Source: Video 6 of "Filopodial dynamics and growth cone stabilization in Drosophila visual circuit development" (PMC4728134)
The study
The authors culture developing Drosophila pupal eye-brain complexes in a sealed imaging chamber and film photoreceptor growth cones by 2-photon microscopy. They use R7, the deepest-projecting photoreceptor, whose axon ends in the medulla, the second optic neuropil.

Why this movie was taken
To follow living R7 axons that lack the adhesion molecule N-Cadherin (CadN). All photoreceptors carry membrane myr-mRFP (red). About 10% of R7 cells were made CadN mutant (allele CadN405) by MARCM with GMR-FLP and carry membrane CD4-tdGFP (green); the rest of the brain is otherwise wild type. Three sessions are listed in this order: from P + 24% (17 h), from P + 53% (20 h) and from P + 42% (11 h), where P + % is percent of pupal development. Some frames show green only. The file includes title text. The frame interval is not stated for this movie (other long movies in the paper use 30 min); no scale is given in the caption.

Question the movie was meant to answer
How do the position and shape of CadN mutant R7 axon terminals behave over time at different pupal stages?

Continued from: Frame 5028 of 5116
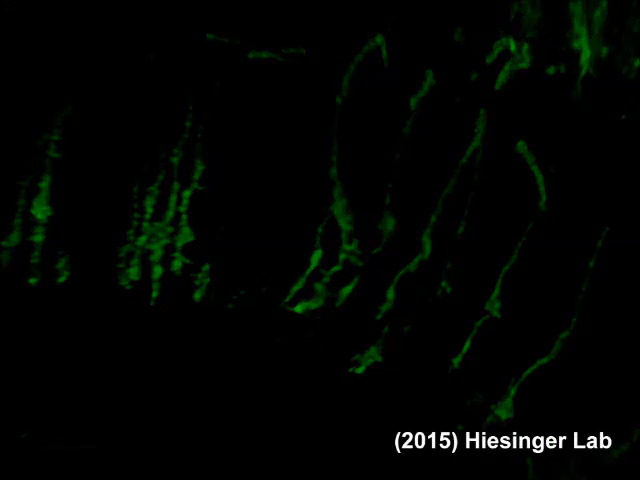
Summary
R7 axons must grow to the right medulla layer, then hold there while their protrusions turn over and the neuropil expands. Here CadN mutant R7 cells arrive but hold unreliably. At the start of the P + 24% session, most mutant growth cones lie in the provisional R7 layer. The followed one remodels over 0–5 h, loses its spread by 8 h, then withdraws about 7 µm toward R8 between 8.5 and 10 h. It stays near R8 to 17 h, while two neighbours keep their depth. At P + 53%, many mutant endings are already shallow; one followed axon loses its deep tip within about an hour, the other after about 17.5 h, ending midway between the R8 and R7 rows. In the P + 42% session (labelled 45%), one retracted axon probes, regains target depth by about 4 h, rebuilds a small growth cone and extends beyond its neighbours by 11 h. Another reaches the layer by 1.5 h, withdraws about 13 µm by 4 h, returns by 5.5 h and forms a tuft at 7 h that does not last. Outgrowth persists; probably adhesive contacts fail to stabilise.

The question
Partly answered. Mutant terminals usually reach the R7 layer, then individually narrow, retract, hold or regrow. Frame 848 shows arrival; frames 1387–1695 show collapse before retraction, the strongest evidence for lost stability. Frames 2421–3675 show shallow endings and further loss at P + 53%; frames 3928–5028 show regrowth, overshoot and repeated contact and withdrawal. These outcomes are clear for a few followed cells. Their frequencies are not, and the three stages come from different brains, so no cell is followed throughout. Earlier retraction in the later sessions is inferred. Wild-type R7 endings in the same study's other movies keep their depth while their filopodia are pruned, which makes a culture artefact less likely, but without CadN rescue the movie alone cannot prove that CadN loss causes each event.

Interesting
1. Collapse and retraction look separable: two neighbouring endings, one club-shaped and one small, kept their depth to 17 h. Normal R7 endings also become small and rounded after about P + 40%, so part of this narrowing may be ordinary pruning. Moderately sure; few cells. Other adhesion molecules may hold them: R7 axons lacking LAR and Ptp69D also arrive, thin and retract (PMC5683756). Removing these together with CadN should make such endings retract if they share the load, but would add little if CadN acts through LAR, as that paper suggests it might.

2. Regrowth seems to have two steps: a thin, easily withdrawn process reaches deep, then a thicker shaft fills in behind, in both followed axons. A filopodium may find the path before microtubules consolidate it. Sure of the order, unsure of the mechanism. Filming actin and microtubule reporters, with acute microtubule disruption, could test it.

3. One regrown axon edged past neighbouring mutant endings from about 9 h and was roughly 7 µm beyond them at 11 h. CadN might also help R7 stop. Low confidence: this is one cell, late, without layer labels, with another axon alongside. Longer filming with an M6 marker, comparing mutant, rescued and control R7 cells, would show whether overshoot is real and lasting.

